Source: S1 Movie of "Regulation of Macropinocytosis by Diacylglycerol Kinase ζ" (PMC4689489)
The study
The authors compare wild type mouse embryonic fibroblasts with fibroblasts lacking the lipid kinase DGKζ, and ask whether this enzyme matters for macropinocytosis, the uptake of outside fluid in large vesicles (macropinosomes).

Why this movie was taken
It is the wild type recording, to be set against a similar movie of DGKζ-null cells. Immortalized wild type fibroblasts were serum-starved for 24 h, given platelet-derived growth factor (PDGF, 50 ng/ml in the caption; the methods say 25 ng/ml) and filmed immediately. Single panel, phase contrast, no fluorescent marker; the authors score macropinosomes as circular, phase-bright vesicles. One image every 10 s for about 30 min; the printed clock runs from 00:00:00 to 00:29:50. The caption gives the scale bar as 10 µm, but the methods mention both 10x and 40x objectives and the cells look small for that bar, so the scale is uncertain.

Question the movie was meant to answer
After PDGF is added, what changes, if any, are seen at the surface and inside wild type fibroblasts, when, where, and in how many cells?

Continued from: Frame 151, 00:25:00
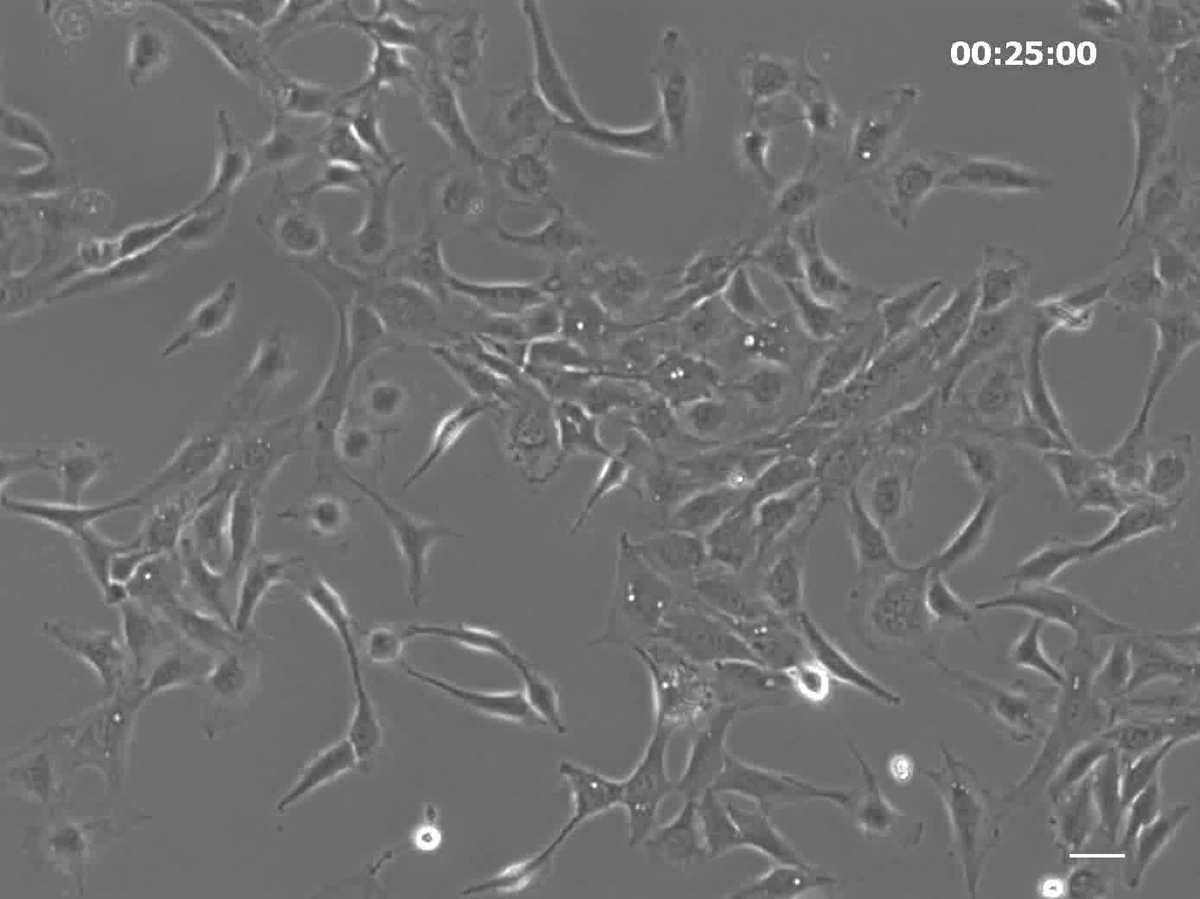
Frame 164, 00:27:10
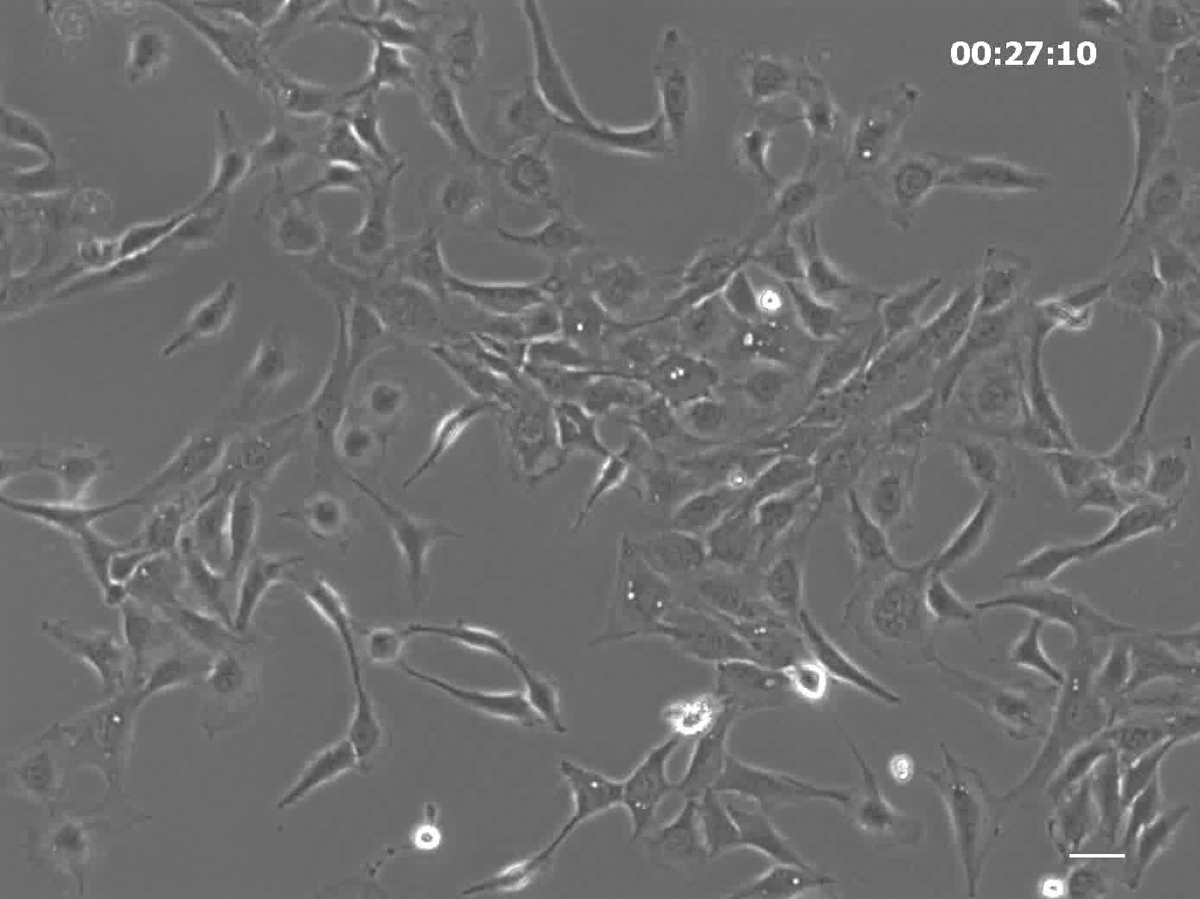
One fibroblast below the central sheet abruptly loses its spread shape, while most others keep their attachments and macropinosomes. It is the granular, vesicle-bearing broad cell: two bright bodies inside it run together at about 25:30, possibly fusing, and at 26:20 it is still held out along a bright, concave edge. By 26:30 that edge has let go, and by 26:40 the cell is a compact, phase-bright body, lobed at 27:10. Adhesions probably failed under actomyosin tension, and the lobes could be blebs. Starvation stress or early death is possible, whereas mitotic rounding is usually slower and smoother. The rounding hides the cell's vesicles, so their fate is unknown.

At the sheet's left margin, the crumpled cell is still ruffling: bright specks gather along its folded border at about 25:20-25:40, while its other border bows into a smooth, thick lip that later straightens. No lasting round vesicle is seen there. The large vesicle and close pair in the sheet persist without clear fusion. A bright body arriving over the sheet by 26:00 and then nearly stopping is probably a loose cell or debris settling, not a macropinosome.

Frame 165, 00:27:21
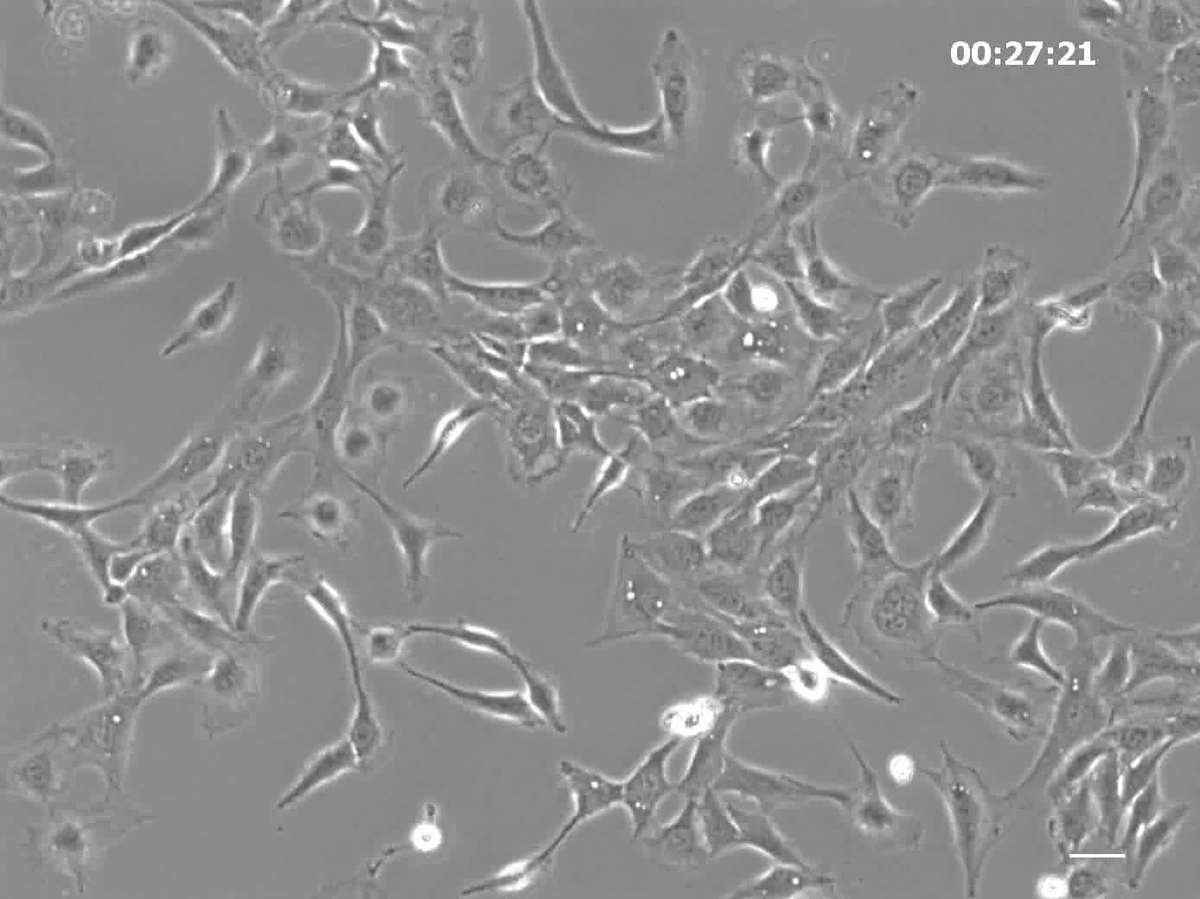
The fibroblasts did not clearly change over these 10 s: they keep their macropinosomes and raise no new ruffle. In the central sheet, the large phase-bright vesicle still sits beside its smaller neighbours and the close pair stays as two bodies. The small groups in the broad cells below also hold their places. The whole field brightens, cell-free gaps included, so the stronger vesicles and margins are illumination, not new uptake or enlargement.

The recently detached cell remains compact and does not respread, so its collapse was a fast step followed by a pause. Its outline looks slightly fuller on one side, which could be a bleb, where cortical actomyosin pressure pushes out membrane, but glare hides its lumps and makes this uncertain. Its spread neighbours keep their attachments, so the failure still looks confined to that cell rather than part of the general PDGF response.

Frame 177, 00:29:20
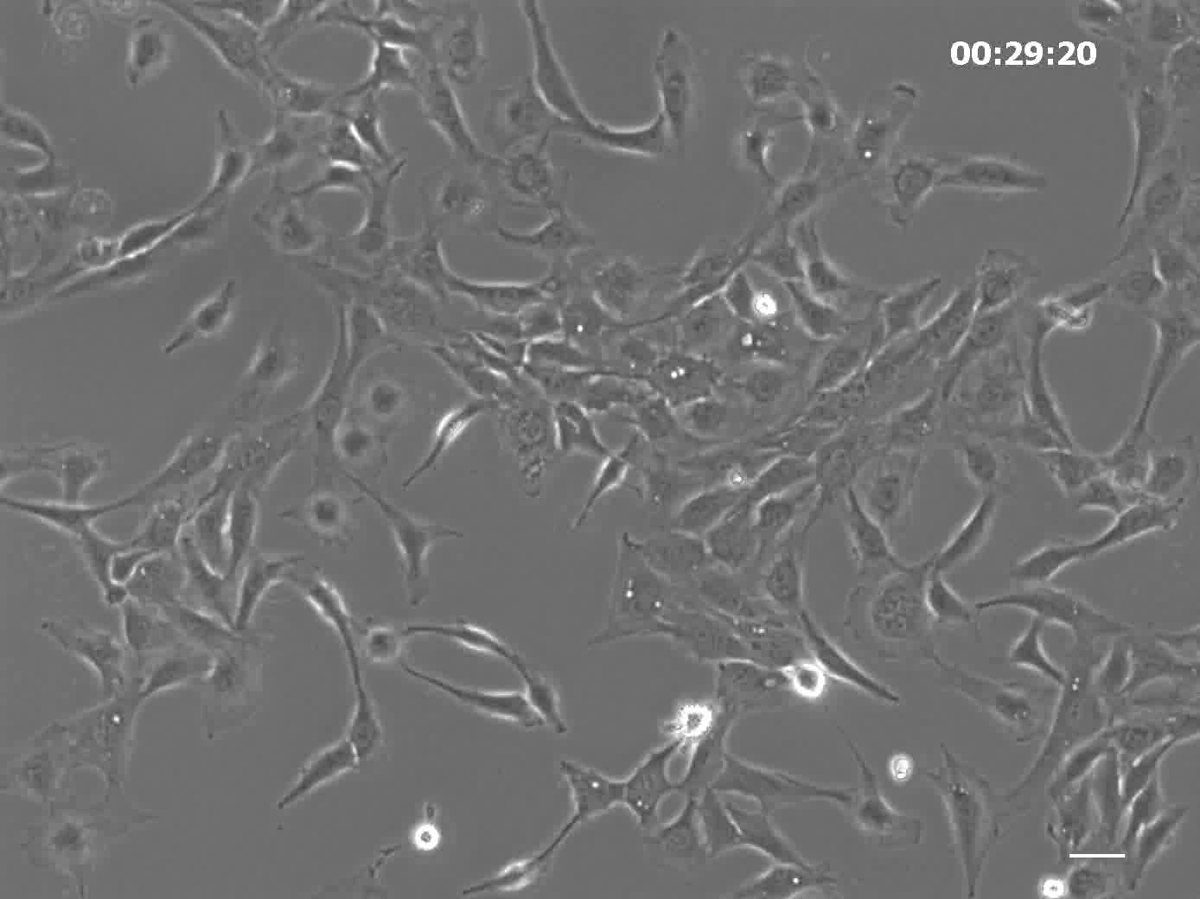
One fibroblast at the lower left margin of the central sheet is still ruffling half an hour into the PDGF response. Its front lip folds back into a thick, curved ridge by about 28:01-28:21, then condenses by 28:41 into a cluster of pale specks behind a narrowing tip, where they remain at 29:20. Actin probably lifted the edge and drew it inward as the protrusion retracted. The specks could be small, newly sealed macropinosomes or crumpled membrane, since sealing is not resolved. The same cell's other border had already crumpled several minutes earlier, so one cell can run successive local rounds of ruffling after most of its neighbours have stopped.

Elsewhere the response stays quiet. The close pair in the sheet and the vesicles in the broad cells below persist without clear fusion. The recently detached cell becomes rounder, with short projections that could be blebs or retraction fibres, and does not respread; its neighbours stay attached.

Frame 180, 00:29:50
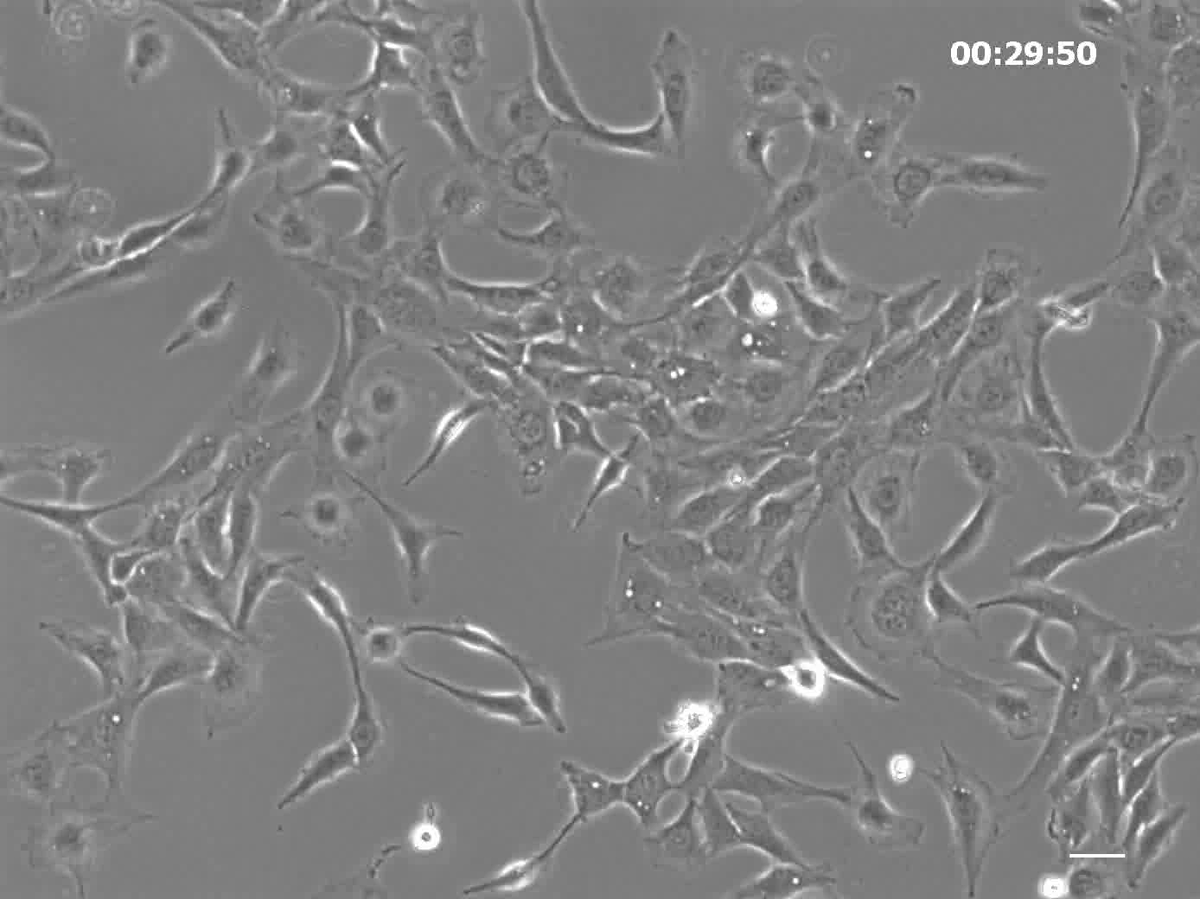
The fibroblasts change little over these last 30 s: they keep their vesicles and start no new circular ruffle. In the central sheet, the large phase-bright vesicle and the close pair stay separate, as do the vesicles in the broad cell below. At the sheet's lower left margin, the pale specks left by the folded edge tighten into two small, rounder bright bodies behind the narrow tip. They are candidate macropinosomes, but the movie ends before persistence can test this. The detached cell stays compact and its neighbours stay spread. The final brightening includes the gaps, so it is illumination.

Across the movie, the surface response rose within minutes of PDGF, closed asynchronously in many spread cells but few spindle cells, and became sparse, while vesicles outlasted it. Several rings, including those in the central sheet and an upper-right cell, were followed as they shrank and left bright vesicles in the same place, which links ruffling to macropinocytosis more directly than timing alone. Other rings left none, so ruffle number would probably overestimate uptake, and the moment of sealing was never resolved. DGKζ's role needs the null cells.

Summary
In fibroblasts generally, PDGF receptors activate PI3-kinase and Rac, and branched actin lifts the membrane into ruffles that can close over medium and form macropinosomes. DGKζ makes phosphatidic acid, which stimulates PAK1 to release Rac1 from RhoGDI (PMC8042443). Here the starved fibroblasts began with smooth edges and few bright specks. Between 1 and 4 min, margins in many spread cells became dark and scalloped. By about 7:40 some outlines had drawn into circular ruffles, which closed at different times, mostly by 16 min; one at the upper edge of the sheet lasted to about 21:30. Phase-bright vesicles appeared from about 6:20. Several formed exactly where a ring had closed: a cluster in the central sheet (9:20-11:30), one after each of two rings in an upper-right cell (by 12:30 and 14:50), and a close pair from the largest central ring (about 16-18 min). Most then kept their places to 29:50. One margin cell was still ruffling at 22:50-28:40. No molecule was imaged and sealing was never resolved.

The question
The movie largely answers it. At the surface, wavy margins formed within 4 min, then rings tightened from about 7 to 21:30, in at least fifteen cells, mostly spread ones; most spindle cells changed little. Inside, a strict count of round bright spots was at most 2 at 3-6 min, 10 at 11:30, 18 at 15:20 and about 20 thereafter, in roughly a dozen cells. In the DGKζ-null movie the same count stayed at 0-1, with no rings that I could see, although that field is more crowded. Frame 00:00:00 gives the baseline, 11:30 and 16:20 show vesicles replacing rings, and 29:50 shows vesicles outlasting ruffles. Without an unstimulated control or fluid tracer, neither PDGF dependence nor uptake is proven, and one movie per genotype cannot establish DGKζ's role.

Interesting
1. Ring closure and vesicle yield are only partly coupled. Of about nineteen rings followed to their end, at least seven left a bright vesicle in place, at least five left nothing visible, and others left small specks, including the one ending near 21:30. I am fairly sure of the mismatch, not of its cause. In macrophages without PI3-kinase activity, ruffles round up but collapse unsealed (PMC8355319), so local PI3-kinase could decide the outcome. Fluorescent dextran with a PIP3 probe would test it.

2. Vesicles grew, then held. The largest central vesicle rose about fivefold in signal from 11:30 to 15:20 and then stayed steady to 29:50, with close neighbours showing no clear fusion, whereas a patch in a broad cell drew into one vesicle by 13:30. Fusion may be limited to an early stage. Persistence is clear; identity is probable. Dextran pulse-chase with Rab5, Rab7 and LAMP1 markers would help.

3. A few cells retracted: a stellate cell from about 10 min, a cell between two spindle neighbours that slowly rounded by 23:40, and a vesicle-bearing cell that turned granular from about 20 min and collapsed within 20 s at 26:20-26:40. Contractility, starvation stress or vesicle overload could contribute. Retraction is certain; any link to PDGF or uptake is a guess. Unstimulated controls, myosin inhibition and a death reporter would separate these.

